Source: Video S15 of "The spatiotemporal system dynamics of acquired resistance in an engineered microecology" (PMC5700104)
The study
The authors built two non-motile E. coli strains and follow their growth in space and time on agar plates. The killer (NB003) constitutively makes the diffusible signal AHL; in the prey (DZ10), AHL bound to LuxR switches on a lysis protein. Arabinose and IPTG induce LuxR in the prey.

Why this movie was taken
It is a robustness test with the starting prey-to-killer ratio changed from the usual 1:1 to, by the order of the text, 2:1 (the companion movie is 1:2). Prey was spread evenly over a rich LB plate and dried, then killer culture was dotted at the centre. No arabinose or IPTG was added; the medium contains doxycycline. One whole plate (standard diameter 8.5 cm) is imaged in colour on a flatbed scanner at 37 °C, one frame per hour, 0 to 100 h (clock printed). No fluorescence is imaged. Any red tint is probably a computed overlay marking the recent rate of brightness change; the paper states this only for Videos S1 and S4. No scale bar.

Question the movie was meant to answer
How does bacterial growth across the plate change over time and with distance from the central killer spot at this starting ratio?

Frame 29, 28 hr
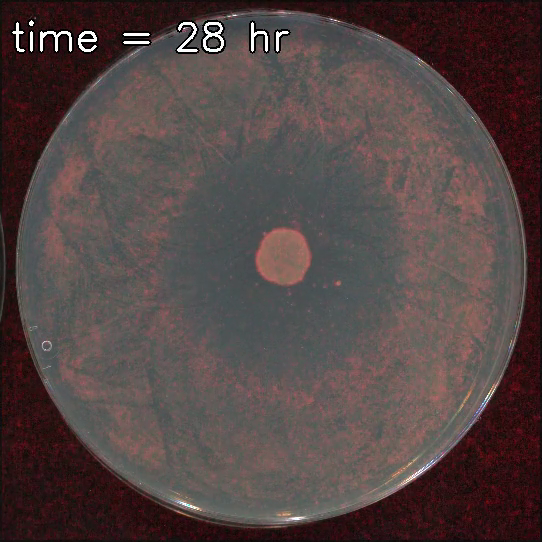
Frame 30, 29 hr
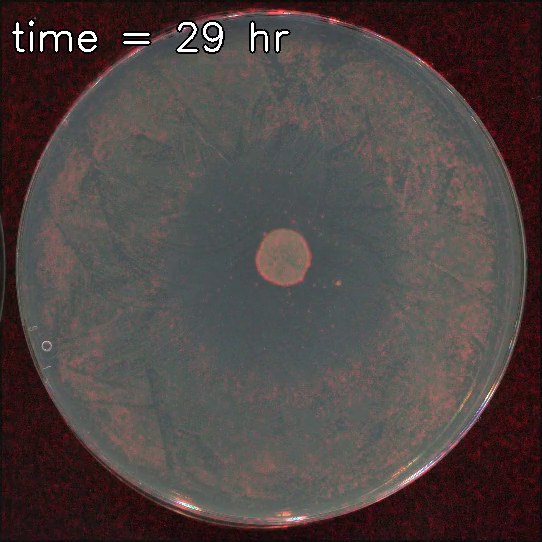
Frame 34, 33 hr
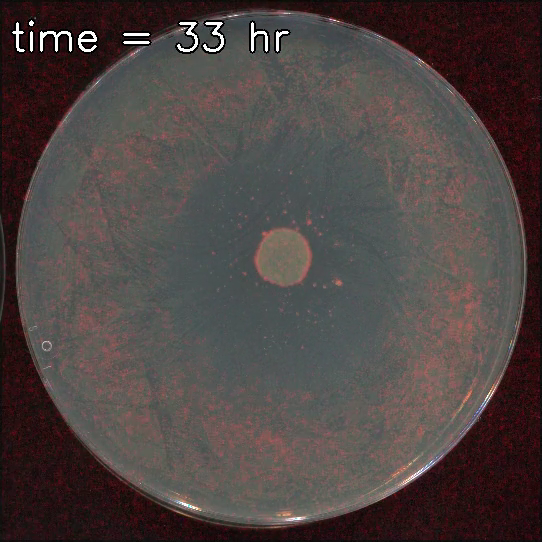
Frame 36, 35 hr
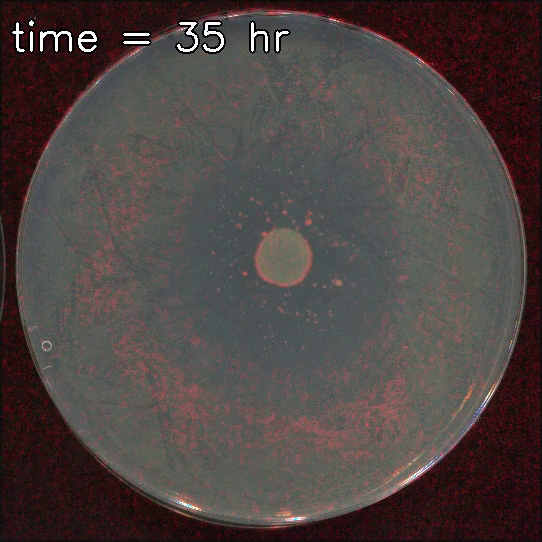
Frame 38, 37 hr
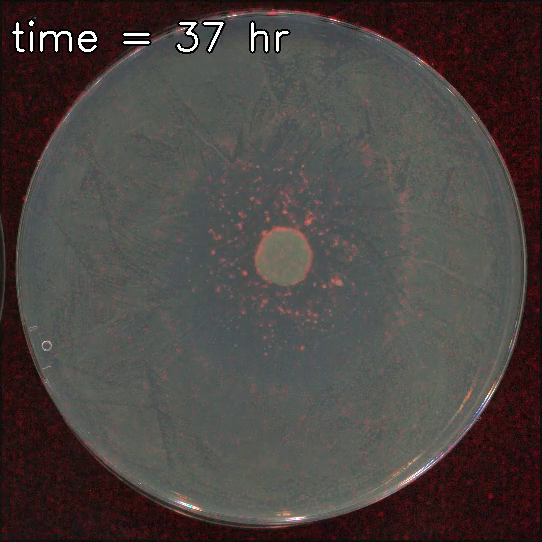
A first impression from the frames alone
The dense outer lawn loses biomass signal in an inward-moving ring, so prey farthest from the killer are lost first. Frames: after peaking near 29 h, the lawn dims. The marked ring is broad at 33 h, concentrates nearer the halo below the killer at 35 h and is nearly gone at 37 h. My notes put the loss at about a fifth of the built-up signal, with no similar fall on the prey-alone plate. Knowledge: a signal from a central source should reach near prey first, so a plain AHL arrival front predicts the opposite order. Inference: AHL may already be above threshold across the lawn, with starvation or stationary-phase entry setting when cells lyse or shrink. The densest, earliest-arrested prey would then go first. About four fifths of the signal remains, so any response is partial or only changes cell scattering.

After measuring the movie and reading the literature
Prey lawn dims almost together, slightly later inward
On this one plate the bacterial prey lawn around a central killer colony lost about a quarter of its built-up brightness around 32 hours, nearly everywhere at once and a little later beside the killer's clear halo, instead of in the outward ring that the paper describes as the general pattern.

What cannot be tested comes first: this is one plate at this ratio, without viable counts or a lysis assay, so loss of cells is inferred from loss of brightness.

The brightness loss is real. In green plus blue, which the red overlay leaves alone, the outer lawn fell 4.7 grey levels between 29 and 37 h against hourly noise of 0.22, about a quarter of its build-up. The surroundings stayed constant and the halo brightened. Some wall pixels dimmed without having grown, so a small optical part is possible.

The controls suggest, but do not show, that this timing needs both killer and lysis-capable prey. Prey alone (S5) did not dim in these hours, and the outer lawn of prey with a disrupted lysis gene (S6) brightened. Yet S5 dims later without any killer, and S6 has a bright front, small inner losses and a later plate-wide drop.

The order is where the first reading overstates. The overlay is unsigned and trails by hours. Measured directly, the outer 16 mm of lawn dims almost together, at 32.3-32.6 h. By time of steepest dimming, 19 of 24 sectors run inward, and fits that allow for leftover growth put 4 of 5 rings later than the outermost one, by about 1.5 h at 20-24 mm from the wall and more, poorly bounded, beside the halo. Half-loss times do not agree: the trend vanishes under stronger smoothing and reverses in green alone. A tilt from upper left to lower right is as large or larger.

Wall-first order repeats in none of the five other movies. S4 runs outward in 23 of 24 sectors at about 1.6 mm/h and S16 mainly outward. S14 starts in a ring 12-16 mm from the wall and spreads both ways. So on 2 of 4 opened plates with killer and original prey, the prey nearest the killer is not first, which a plain AHL arrival front would require.

The starvation timer failed its test. Dimming does not follow growth-stop time in S15 (rho 0.03) or S14 (0.01), density predicts it in S15 but not S14, and S4 waited from 18 h to 40-57 h.

The paper reports the wave, lists S15 as having one, and doubts that AHL diffusion explains it. It calls waves generally outward and S15 similar to 1:1; no figure viewed plots S15. What is left as new is only the order on S14 and S15.

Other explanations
1. Starvation or stationary-phase timer with AHL already saturating (first reader): about 20%. For: in S15 denser patches dim earlier (rho -0.40; partial -0.46), and in S4 weakly (partial -0.11). Against: no relation to growth-stop time in S15 (rho 0.03) or S14 (rho 0.01); density has little relation in S14 (rho -0.08); S4 stopped growing at about 18 h but dimmed at 40-57 h. The growth-stop estimate is coarse (hourly frames), so this is a failed prediction, not a disproof.
2. AHL arrival front from the killer: under 5% for S15, where the order is wrong. It fits S4.
3. Leaky or stress-triggered lysis starting at local spots, as the authors speculate: about 30%, overlapping with the best explanation. For: S14 starts in a mid-lawn ring, S15 in the upper left, S5 has a late wave at one spot. Against: S5 shows nothing at 30-37 h.
4. Inward order made only by leftover growth near the halo: about 25%. For: half-loss slopes vanish or reverse with smoothing. Against: fits that include leftover growth still prefer a lag (SSE 0.150 against 0.300 at 20-24 mm).
5. Condensation, drying or lamp drift: about 5-10%. For: the wall pixels that dimmed without growth and the plate-wide late drop in S6. Against: flat corners and a brightening halo.
6. Pigment (mCherry) or change in cell size instead of lysis: about 20%. Not testable, as red is covered by the overlay in S15.

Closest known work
Nearest, opened: PMC5700104 (source). Same strains, same dimming wave. Left as new: the order in S15 (nearly synchronous, halo edge last) and the two-way spread in S14, where the paper says outward and similar.
Opened, passages only: PMC13066622. Death fronts in E. coli packed in gel, where nutrient supply and not drug arrival sets progress. Same idea that metabolic state can set death order; differs in using antibiotics, a slow true front, and fed cells dying first.
Not opened, opening lines seen in search: PMC7273699 (slower-growing E. coli die more slowly in starvation); PMC5029484 (gene E lysis leaves intact empty envelopes, which would fit partial loss of scatter).

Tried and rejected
- Reading the ring from the red overlay: rejected, unsigned and trailing.
- Half-loss time as sole order measure: rejected, its slope vanishes or reverses with smoothing in G+B and green.
- Growth-stop time as predictor: no relation in S15 or S14.
- Local density as predictor: seen in S15, not in S14.
- Illumination drift: corners flat.
- Automatic killer positions in a check were wrong for S6 and S5 and about 13 px off for S15's printed value (S15 used a hand-set one); checks use hand-set positions.
- S14 whole-plate slope: two opposite slopes cancel.
- Thin lawn as the reason for the order: not kept, since S16 is also thinner than S4 yet runs mainly outward.
- Literature searches returned no other report of this system.
- Not run: other killer plates (S9, S12, S13), as the five-movie limit was used.

